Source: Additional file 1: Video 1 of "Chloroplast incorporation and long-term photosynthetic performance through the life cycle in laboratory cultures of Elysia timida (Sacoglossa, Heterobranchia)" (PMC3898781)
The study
The authors rear the Mediterranean sacoglossan Elysia timida in the laboratory, offer juveniles and adults different algae, examine chloroplasts in the slugs' digestive gland cells by electron microscopy, and follow photosynthetic activity during starvation by PAM fluorometry.

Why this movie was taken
It belongs to the juvenile feeding observations. Earlier literature reported a different alga as the juvenile diet. Here young, shell-less, crawling juveniles that have completed metamorphosis are given young, non-calcified stalks of the unicellular green alga Acetabularia acetabulum, the known adult food. Parents do not pass plastids to their offspring. No stain or fluorescent marker is mentioned; colours appear natural, and green is the colour of the algal chloroplasts. The paper's juvenile trials were watched through a stereomicroscope; the setup for this video is not specified. Single view; magnification differs between the first and last frames. No scale bar, clock or playback speed is given.

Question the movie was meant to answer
How do young juveniles behave towards the algal stalks, and does the appearance of the animals or the alga change?

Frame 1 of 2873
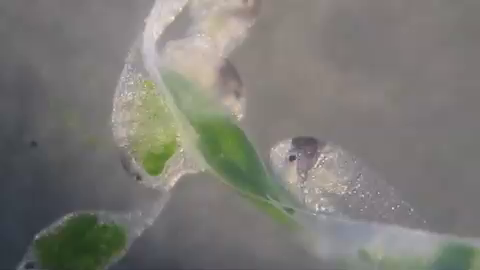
Juvenile *Elysia timida* are feeding, or have just fed, on young *Acetabularia* stalks. Each stalk is part of one giant cell, in which a wall encloses chloroplast-bearing cytoplasm around a large vacuole. With no cross-walls, one puncture can give access to a long stretch of contents. Sacoglossans are known to pierce algal walls with a single file of radular teeth and suck out the cytoplasm with a muscular pharynx. Digestive gland cells then take up the chloroplasts by phagocytosis, and in this species some can be kept working.

Because parents pass on no plastids, green inside a juvenile should come from food. The movie therefore tests whether juveniles attack this alga, and whether chloroplasts move from stalk to slug.

The animals already differ. The juvenile beside the stalk has a pale green interior with a denser green pocket near its eye-bearing head, probably recently swallowed material. Its neighbour, partly in view, is packed with dark green, while the one across the stalk, with a black eyespot and dark head pigment, is still almost colourless. The stalk is green in some stretches and clear in others, consistent with partial draining, although cytoplasm withdrawing after injury could also clear it. Piercing and flow cannot be judged from one frame.

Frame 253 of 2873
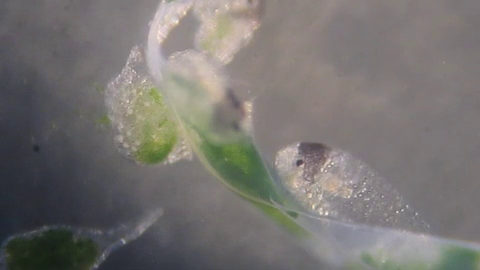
The juveniles are searching and handling the stalk by muscular movement, but no transfer of chloroplasts can be seen yet. The animal overlapping the upper end of the green stretch swings its pigmented head toward that stretch, draws back, then returns. This is probably probing for a place to grip and pierce, though its mouth is hidden. The stalk looks paler there mainly because the slug's body overlaps it, so this is not evidence of draining; the exposed cytoplasm beside it stays densely green.

The pale green juvenile shortens and turns its eye and head pigment out of view. Its green pocket becomes rounder and less sharply bounded, most simply because the soft body squeezes and tilts the gut, though some mixing of swallowed material is possible. The dark green animal crawls away from the group, trailing its tail, and might already be well fed. The colourless juvenile stays against the stalk without greening, so contact alone does not show that it is feeding.

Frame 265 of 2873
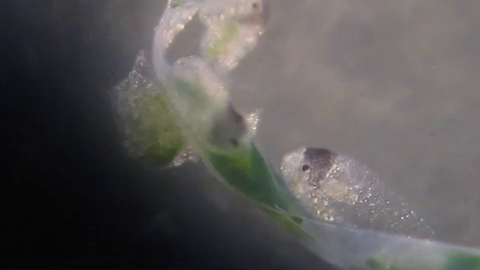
The juveniles stay where they were on and around the stalk, and no chloroplast transfer is visible over this short interval. The one movement that stands out is in the animal overlapping the stalk: its pigmented head edges a little further along the wall and covers slightly more of the green stretch. This is probably continued probing, or settling onto a spot before piercing, but the mouth remains hidden. The uncovered cytoplasm beside it stays dense, so the stalk shows no sign of draining.

The pale green juvenile's gut looks duller only because a shadow falls over that side, which also hides the dark green animal; neither change shows digestion or departure. In the better-lit area, the colourless juvenile remains free of green, with its eye and head pigment unchanged. The juvenile further up the stalk keeps its narrow green streak, probably earlier food in its gut or digestive gland.

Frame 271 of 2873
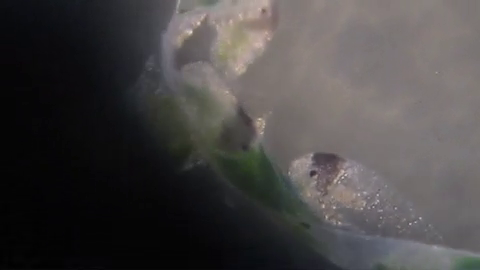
The juveniles hold their places on the stalk, and no feeding step can be seen in this brief interval. Stalk and animals shift together, so the preparation or view moved rather than any slug crawling. The juvenile overlapping the stalk keeps its pigmented head against the upper edge of the dense green stretch, which suits an animal gripping or probing the wall, but its mouth is hidden and piercing cannot be confirmed.

The green across that animal's body looks more even than before. This could be chloroplasts in its gut or algal cytoplasm seen through its translucent tissue, and because the lighting changes at the same time, it is not evidence of fresh uptake. The exposed algal cytoplasm keeps its extent, with no sign of draining. The pale green juvenile's gut dims only as the shadow deepens over it, while the better-lit colourless juvenile still shows no green.

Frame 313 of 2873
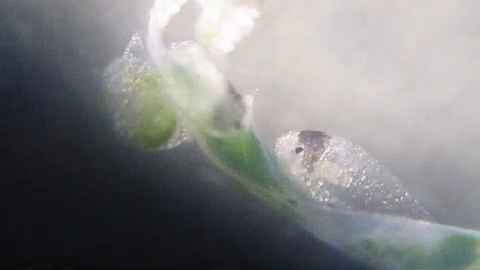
The pale green juvenile holds a substantial earlier algal meal inside its body. As the light returns, its green appears as a rounded mass surrounded by colourless, speckled tissue, denser toward one end and paler elsewhere, with shadow still over much of it. This fits chloroplast-rich food held in the gut or a simple, sac-like digestive gland that is unevenly filled. In adults, fine gland branches spread plastids through much of the body, and nothing like that is visible here. The brightening comes with the lighting, so it does not show new uptake.

The juvenile overlapping the stalk keeps its pigmented head at the edge of the dense green cytoplasm, with no clear stroke, puncture or draining. The green across its body resembles the alga's deeper tone more than its neighbour's yellower gut, so some is probably stalk seen through or beside it. The colourless juvenile shows a pale yellowish interior, perhaps an unfilled digestive gland or remaining reserves, and still no green.

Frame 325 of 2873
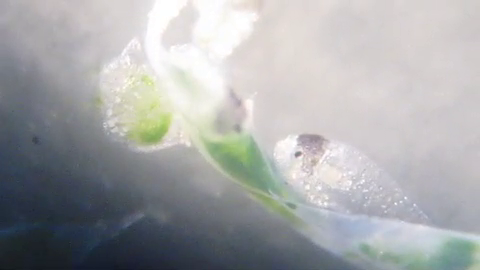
The juveniles stay in place and no feeding step is visible; stronger lighting mainly gives a better view of what the pale green animal has already eaten. Its algal material is unevenly distributed, with a dense pocket at one end of the gut region, a small separate patch nearer the other end, and paler green between. The chloroplasts probably sit in several pockets or folds of the gut or a simple digestive gland, some more filled than others. The pattern emerges with the light, so it does not show chloroplasts spreading during this interval.

The juvenile overlapping the stalk keeps its pigmented head against the dense green cytoplasm, which retains its extent. Its body looks paler under glare, so this is not loss of food. The colourless juvenile remains beside a largely cleared stretch of stalk without greening, so there is still no evidence that it has fed on chloroplasts.

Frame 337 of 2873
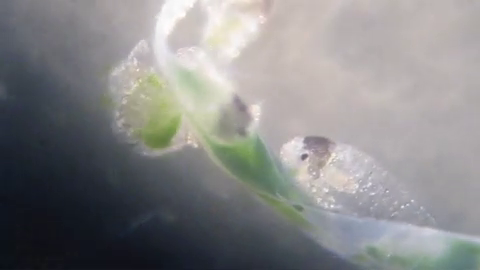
The pale green juvenile is probably rolling or gently contracting against the stalk, which changes how its earlier meal is seen. Its body moves slightly more than the drifting stalk, and the green shifts toward the stalk-facing side while the speckled outer tissue looks broader. The dense pocket now continues up that side toward the smaller patch. This supports a soft, folded gut or simple digestive gland with connected, unevenly filled spaces. Muscular squeezing could also push contents along it, but a turning body explains the change just as well, and there is no clear gain in green.

The juvenile overlapping the stalk keeps its pigmented head at the edge of the dense cytoplasm, which does not shrink. Green returns across its body, and in the juvenile further up, as glare fades, so neither shows new uptake. The colourless juvenile's gut remains unfilled, but a faint yellowish-green tint shows on the stalk-facing side of its head and at the rear edge of its head pigment. This could be the first algal material at its mouth and oesophagus, though fading glare and the stalk beside it could also give such a tint.

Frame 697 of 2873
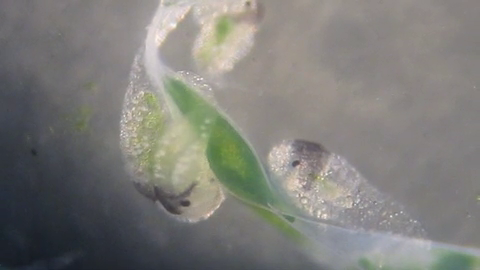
The colourless juvenile now probably swallows its first algal cytoplasm. A yellowish-green strand appears just behind its head pigment early in the interval, where the oesophagus should run. The cream-coloured sac behind it, free of green until now even in good light, then turns pale green and by mid-interval holds a compact green spot. The strand coming first and the sac second is the order expected if a pharynx pumps chloroplast-rich material into a simple digestive gland. The spot later spreads into a fainter trace, probably as the gut mixes or moves it. The mouth lies hidden against the stalk's narrow lower end, so the puncture itself is not seen.

The juvenile further up the stalk probably swallows too. A dense green mass gathers just behind its head pigment, under an olive band crossing the head, and extends tailward, although it held only a pale streak there before.

The juvenile overlapping the stalk instead gives up its place without visibly draining it. It swings its head until it lies across its pale green neighbour, uncovering dense, continuous cytoplasm. Away from the stalk its body is pale yellowish with rows of whitish granules and no dense pocket, so its earlier green was mostly alga seen through it. The pale green juvenile stretches its head forward again, with its dense pocket just behind the eye until the other animal covers it.

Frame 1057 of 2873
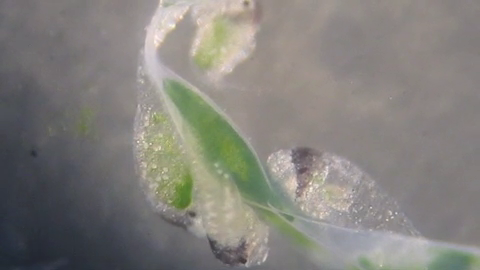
The juvenile further up the stalk moves its newly gathered green meal along the gut. The dense mass behind its head pigment lengthens tailward until green fills a streak almost to the far end of the gut, then becomes broader and paler. The body outline changes little, so gut contractions are probably distributing recently swallowed cytoplasm, though rolling could contribute.

The roaming juvenile slides off its neighbour's head, head first, without feeding on the stretch of stalk it had covered. It first turns to show both eyes, then slowly lengthens, and late in the interval slides forward into the gap beside the stalk, its rear still between neighbour and wall. Muscles probably reshape the body while the ciliated foot carries it. The algal cytoplasm it uncovers is dense and unbroken, and its body still holds no obvious green pocket.

Its shift exposes the neighbour's compact, strongly green pocket behind the eye, confirming that this meal was hidden, not lost. Any gain while covered cannot be judged. The nearly colourless juvenile turns its eye from view late on and keeps its small meal as a faint strand and patch, without clear gain.

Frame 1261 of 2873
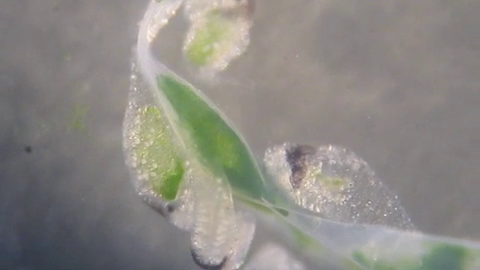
The roaming juvenile explores with its front end while its rear stays beside the stalk. It swings its head, pulls it into a short, rounded shape, then stretches it away from the stalk. Muscles squeezing a fluid-filled body probably produce these changes, and the pause between retraction and extension looks like searching rather than steady feeding. Its whitish rows of granules remain visible, with no green pocket. The algal cytoplasm beside it stays dense and unbroken.

In the neighbour, the dense pocket behind the eye softens, then regains its sharp edge. Gut contraction, slight rolling or changing focus could each explain this; no lasting gain in green is evident.

The nearly colourless juvenile keeps a small green streak as its head pigment shifts, as expected of material inside its gut rather than stalk seen through tissue. A pale, blurred body, probably another juvenile, enters near the roaming animal late on.

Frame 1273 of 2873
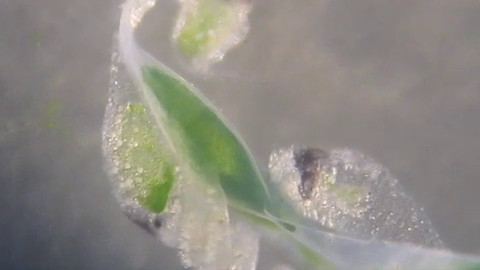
The juveniles hold their positions, and no feeding step or chloroplast transfer is visible in this short interval. Animals and stalk enlarge and shift together, so the closer view explains their apparent growth and carries the roaming juvenile's head out of sight; its rear still lies beside the stalk. The dense algal cytoplasm keeps its proportions and sharp upper end, with no sign of draining.

The closer view shows the pale green juvenile's meal better. Its dense pocket stays just behind the eye and head pigment, while the paler gut region beyond it is grainy and mixed with clear, rounded bodies. These could be lipid droplets, gland cells or vacuoles in or over the digestive gland, but whether any chloroplasts are inside its cells cannot be resolved.

In the nearly colourless juvenile, the small green streak becomes a more diffuse patch. Slight gut movement, rolling or focus could explain this; it does not show a new meal.

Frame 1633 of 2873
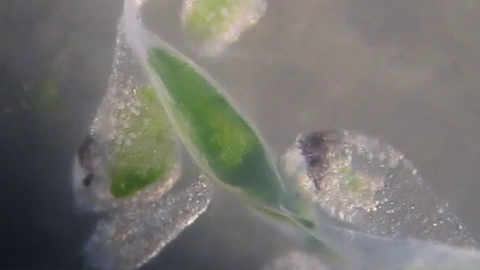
The roaming juvenile now pulls away from the stalk without a visible meal. For most of the interval its rear stays wedged between its neighbour and the wall. It then doubles back quite quickly, its pigmented head appearing beyond the neighbour's head, and draws its tail clear. Its granular body still has no green pocket.

The alga's cytoplasm stays dense along most of the exposed stretch, but its narrow lower end, beside the nearly colourless juvenile's head, begins to thin and draw away from the outer wall. Slow removal of cytoplasm there would do this, as could contraction after wounding. The departing slug had overlapped part of that edge, so the extent of the change is uncertain. The nearly colourless juvenile itself keeps only its small green trace.

As the roaming animal moves off, the pale green juvenile swings its head away from the wall, while its narrow tail end stays drawn out along the stalk. Its dense pocket turns with the head, changing from a wedge to a broad band across the front of the gut. Bending and squeezing of a soft gut probably spread the same contents; fresh uptake is unlikely with the head turned away. The clear, rounded bodies move with the animal, so they belong to its tissue.

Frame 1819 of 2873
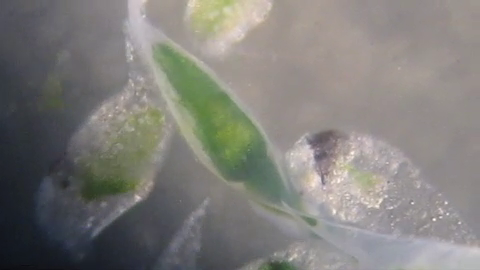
The alga's cytoplasm is pulling in at its narrow lower end, next to the nearly colourless juvenile's head. A clear gap opens between cytoplasm and outer wall, and a distinct step forms where the dense mass narrows to a thinner neck, while the broad part above keeps its width. Suction by the juvenile lying there could remove cytoplasm this slowly, and contraction away from a wound could add to it. The animal's green trace wavers and looks only a little larger at the end, so uptake at this point is suggested rather than shown.

The pale green juvenile is crawling off the stalk with its earlier meal still inside. Its front end advances gradually and spreads into a broad, clear margin, while its tail stays drawn out along the wall, probably held by mucus or the sole of the foot. The dense pocket flattens into a softer band behind the eye, as expected if the stretching body squeezes a pliable gut. Focus and shadow blur it, so neither digestion nor chloroplast loss is shown.

The roaming juvenile glides away ahead of it, until only its tapering, granular tail remains in view, with no green. Below the stalk, another juvenile moves further into view and reveals a dark green mass, probably a substantial earlier meal.

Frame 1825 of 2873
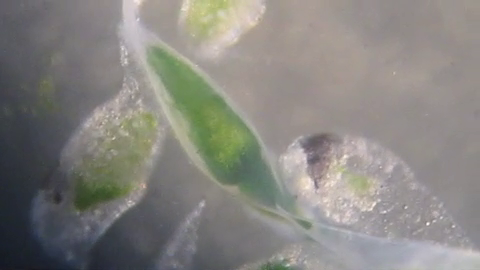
The pale green juvenile continues to crawl away from the stalk by stretching, without taking in more alga. Beyond the shared drift of the view, its eye and dense pocket advance a little while its narrow tail stays beside the wall, so the front is moving ahead of a rear that is still held. The pocket looks sharper and greener as the head clears shadow or comes into focus, which supports my view that its earlier softness was not chloroplast loss.

The nearly colourless juvenile stays beside the stalk. Its food trace is a thin green strand behind the head pigment, leading toward a small patch amid pale, granular tissue. This could be a little algal material in the gut and the entrance to the digestive gland, but the patch becomes only slightly more compact, within what a small turn or focus change could produce. The algal cytoplasm keeps its extent, so no draining is visible.

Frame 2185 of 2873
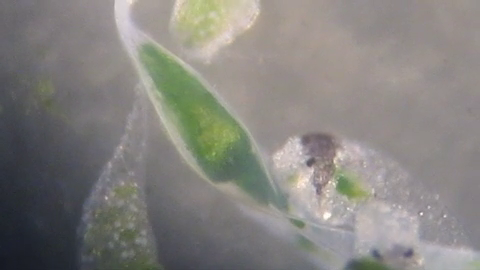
The nearly colourless juvenile is now filling its gut with algal material. The faint patch behind its head pigment enlarges through the whole interval, first as a pale triangle fed by a thin strand from the pigment, then as a slanted strip, and finally as a compact, saturated green pocket. At unchanged magnification its green area grows roughly threefold and becomes much denser. Its eye turns into view and rolling could reshape the patch, but hardly supplies so much steadily accumulating green.

The spot on the stalk-facing side of its head, probably the mouth or pharynx, turns yellowish-green, fades to cream and greens again more than once in the second half. Pharyngeal pumping would give this, though small head turns could imitate it. Its front end lies against the alga's narrow lower end, where the cytoplasmic neck has thinned and stands away from the wall. Chloroplast-rich cytoplasm is therefore probably passing from that neck into the slug, although the puncture is hidden.

The pale green juvenile bends its head around and crawls off head first, carrying its dense pocket out of view while its tail thins into a long taper. The roaming juvenile has also left. A juvenile with two dark eyes and dense green contents behind them pushes its pale head across the cleared stalk, probably the well-fed animal seen below it earlier.

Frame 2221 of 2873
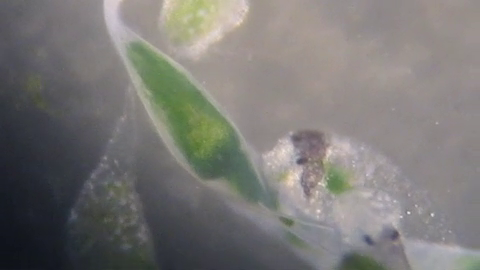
The nearly colourless juvenile holds its compact green meal while its gut reshapes it, and it stays against the alga's thinned lower neck. The pocket behind its head pigment shortens gradually from a slanted wedge with a yellowish tip to a rounder mass. Gut contraction could do this, and the neighbour's advancing head also presses on or covers the tip, so the smaller outline is not loss of food. A faint green line intermittently crosses the head pigment near the eye toward the pocket, perhaps alga in the oesophagus. The yellowish-green spot nearer the stalk wavers. These signs fit the slow swallowing that has already filled the pocket, but no further gain shows in this short time, and the algal neck and the small clump below it remain.

The two-eyed juvenile pushes and turns its broad, pale head farther over this animal, more like exploration or crowding than feeding. The departing juvenile's tail stays drawn out; its green dulls with shadow and focus, not demonstrable digestion.

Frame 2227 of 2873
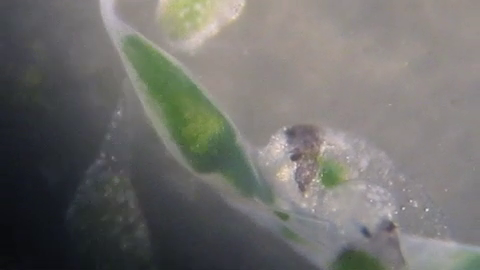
The nearly colourless juvenile may be passing another small portion of alga back through its head. The yellowish-green tint on the stalk-facing side of its head fades to a cream, granular patch, while a yellowish-green link becomes clearer between the head pigment and the front of the compact green pocket. Pharyngeal pumping that clears the mouth region and pushes cytoplasm along the oesophagus would give this sequence, and the spot has alternated like this before. A single change this brief could also come from a slight head turn or focus change. The pocket itself does not clearly enlarge.

The algal neck and the small clump near its narrow end persist over this short time. The two-eyed juvenile keeps its head over its neighbour, and the departing juvenile's green dulls as the shadow deepens.

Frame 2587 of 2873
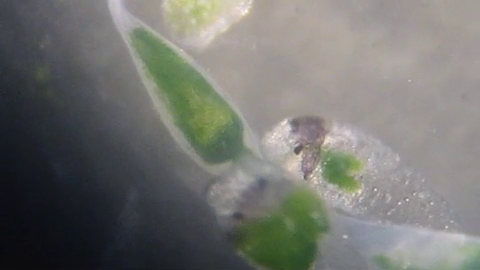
The nearly colourless juvenile roughly doubles its meal as the alga beside its head loses its lower neck. Its compact pocket first lengthens tailward while the two-eyed juvenile's head partly hides it. When uncovered, it is a much larger, two-lobed mass that persists, probably chloroplast-rich material filling two pouches of a simple digestive gland. Turning could reshape an old meal, but hardly explains this much added green.

The algal neck keeps its narrow shape at first, then shrinks upward over about eighty frames in mid-interval and leaves a sharply rounded end above a clear, walled stretch. Suction through a puncture would do this, although cytoplasm can also withdraw after wounding. The two-eyed animal's translucent head lies across the neck as it withdraws, so it may have drained or disturbed it too; both mouths are hidden. It swings its head from its neighbour onto the stalk, showing a dense, already large green mass.

Near the end the cytoplasm changes direction. A green point grows from the rounded end and creeps down the wall nearest the smaller juvenile's head, into a strip that had just been clear. Suction drawing cytoplasm out, or the alga's own streaming and recovery, could each produce this. The small algal clumps lie under the two-eyed animal, so their fate is unknown.

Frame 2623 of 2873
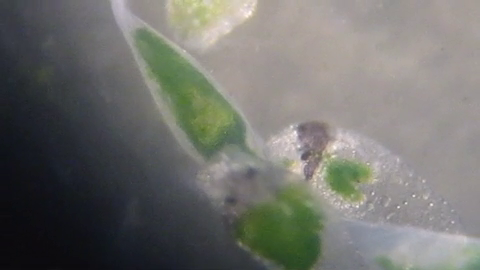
The nearly colourless juvenile is probably swallowing in pulses. The spot on the stalk-facing side of its head, likely the mouth or pharynx, turns yellowish-green, clears to cream, greens again, clears, and ends green. A link in front of the gut pocket tends to green as the spot clears. Muscular pharyngeal pumping that fills with cytoplasm, then squeezes it down the oesophagus, would give this alternation. Small head turns could mimic it, but repetition makes that less likely. The two-lobed pocket also looks slightly fuller, though stretching or turning could explain that.

The alga continues to send cytoplasm back into its cleared end. The green point on the rounded cytoplasm lengthens into a thin strand along the wall toward this head, perhaps the supply being drawn, though the alga's own movement of cytoplasm could extend it.

The two-eyed juvenile pushes its head onto that end, hiding part of it, while its large green mass changes from lobed to rounder, as a soft gut would when squeezed. Its own sucking cannot be seen.

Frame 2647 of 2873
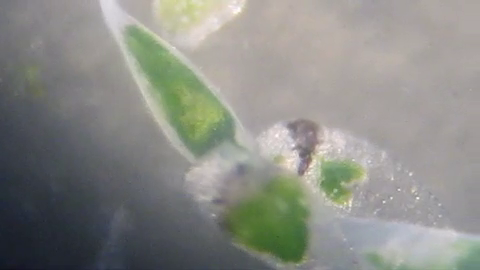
The nearly colourless juvenile is probably still swallowing in pulses at the same place. The small spot at the stalk-facing side of its head fades from yellowish-green to cream and greens again more than once, as expected if a muscular pharynx fills with cytoplasm and then empties. The passing shadow makes each faint swing less certain, but the spot's hue changes while the nearby tissue stays cream. The meal keeps its two lobes, with a slightly deeper notch between them; gut contraction or a small turn would do this, and no clear gain in volume shows.

The algal cytoplasm keeps its extent, and its thin strand still runs down the wall toward this head. Any draw is therefore too small to see over so short a time, or is replaced by cytoplasm moving down the strand.

The two-eyed juvenile keeps its head across the cleared end and turns slightly, so its eyes become less distinct and its green mass looks smoother and more tapered. That fits squeezing or rolling of a full gut; its mouth remains hidden.

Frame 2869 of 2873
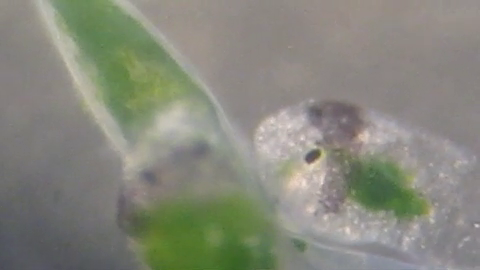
The alga's cytoplasm first flows further back into its cleared lower end. The thin strand along the wall widens into a tapering green band that reaches down beside the nearly colourless juvenile's head. Continued suction could draw it there, or the alga's own streaming could be refilling the space, so the cleared end was not permanently lost or sealed. The two-eyed juvenile briefly draws aside, exposing this band, then stretches its pale head over it and up the stalk. Late on the band looks thinner and fainter, but the blurred head covers most of it, so renewed draining cannot be told from overlap. One small algal clump reappears beside the wall, so not all were eaten.

The nearly colourless juvenile rolls its head, bringing its eye into view. Its meal loses the notch, becomes blocky, then tapers tailward, as turning and gut contraction would produce; it does not gain before the view closes in, and its later apparent growth comes with the closer view. The head spot stays faintly yellowish-green, without clear new pulses.

Overall, the movie supports juveniles feeding on *Acetabularia*, with algal green probably passing into at least two animals. It cannot show whether those chloroplasts enter gland cells or keep working; in other laboratory-reared juveniles of this species, functional retention was found only after 15 days post-metamorphosis [PMC5636068].

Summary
Juvenile *Elysia timida* search *Acetabularia* stalks with muscular head movements and a creeping foot, and some stay at one place and fill with green. Sacoglossans are known to pierce the wall with radular teeth and suck out cytoplasm. Because the stalk is part of one giant cell, a puncture can give access to much of its contents.

At frame 1 some juveniles already hold green meals, while one beside the stalk's narrow lower end is colourless. By 697 that animal has probably swallowed its first alga: a yellowish-green strand appears behind its head pigment (about 341), then the cream gut sac turns green (about 411–481). A juvenile further up gathers a dense green mass behind its head (about 506–697), which spreads tailward by 1057. One roaming juvenile probes the stalk and leaves without a visible meal, and the pale green juvenile crawls off with its earlier one.

The first animal's meal stays small until about 1825, grows several-fold by 2185 and roughly doubles again by 2587. Meanwhile the alga's lower end thins (about 1500–2227) and withdraws to a rounded end (about 2386–2466). From about 2561 cytoplasm creeps back along the wall toward the feeding head and widens into a band. A well-fed, two-eyed juvenile lies over this end for much of that time.

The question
The movie answers this largely. The juveniles approach, probe and stay on the stalks, though some leave without visibly feeding. One animal changes convincingly: no green to frame 325, a first small meal by 481, and a large green mass by 2587. Most of that growth occurs at unchanged magnification. The alga already has cleared stretches at frame 1, and its nearest cytoplasm thins and withdraws as that animal fills. Together these make feeding very likely. Piercing and flow through the mouth are never seen, and gland-cell uptake, chloroplast survival and photosynthesis cannot be judged. In other laboratory-reared juveniles of this species, functional retention was found only after 15 days post-metamorphosis [PMC5636068], so these plastids may simply be digested if the animals are younger.

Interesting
1. The spot at the feeding juvenile's mouth alternates between green and cream from about 2056, most clearly at 2587–2647. It could report pharyngeal filling and emptying. I am moderately sure; head turns or focus could mimic it. High-speed, side-on imaging of the mouth, with intensity traces from spot, oesophagus and gut, would test this.

2. The alga's cytoplasm withdraws to a rounded end, then extends back into the cleared stretch (about 2386–2716). The alga may contract after wounding and then recover by streaming, or suction may draw the cytoplasm back out. The reversal is clear, but my confidence in either cause is low, because slugs lie over the site. Compare needle-punctured, slug-fed and intact stalks, with cytoskeletal inhibitors.

3. The two-eyed juvenile, already full, joins its neighbour at the feeding site (2185–2869). Leaking cytoplasm or an existing puncture may attract others, so that one animal's bite helps the next. My confidence is low because crowding or chance could explain it. Offer juveniles punctured and intact stalks, with and without a feeding neighbour, and score visits and feeding delay.

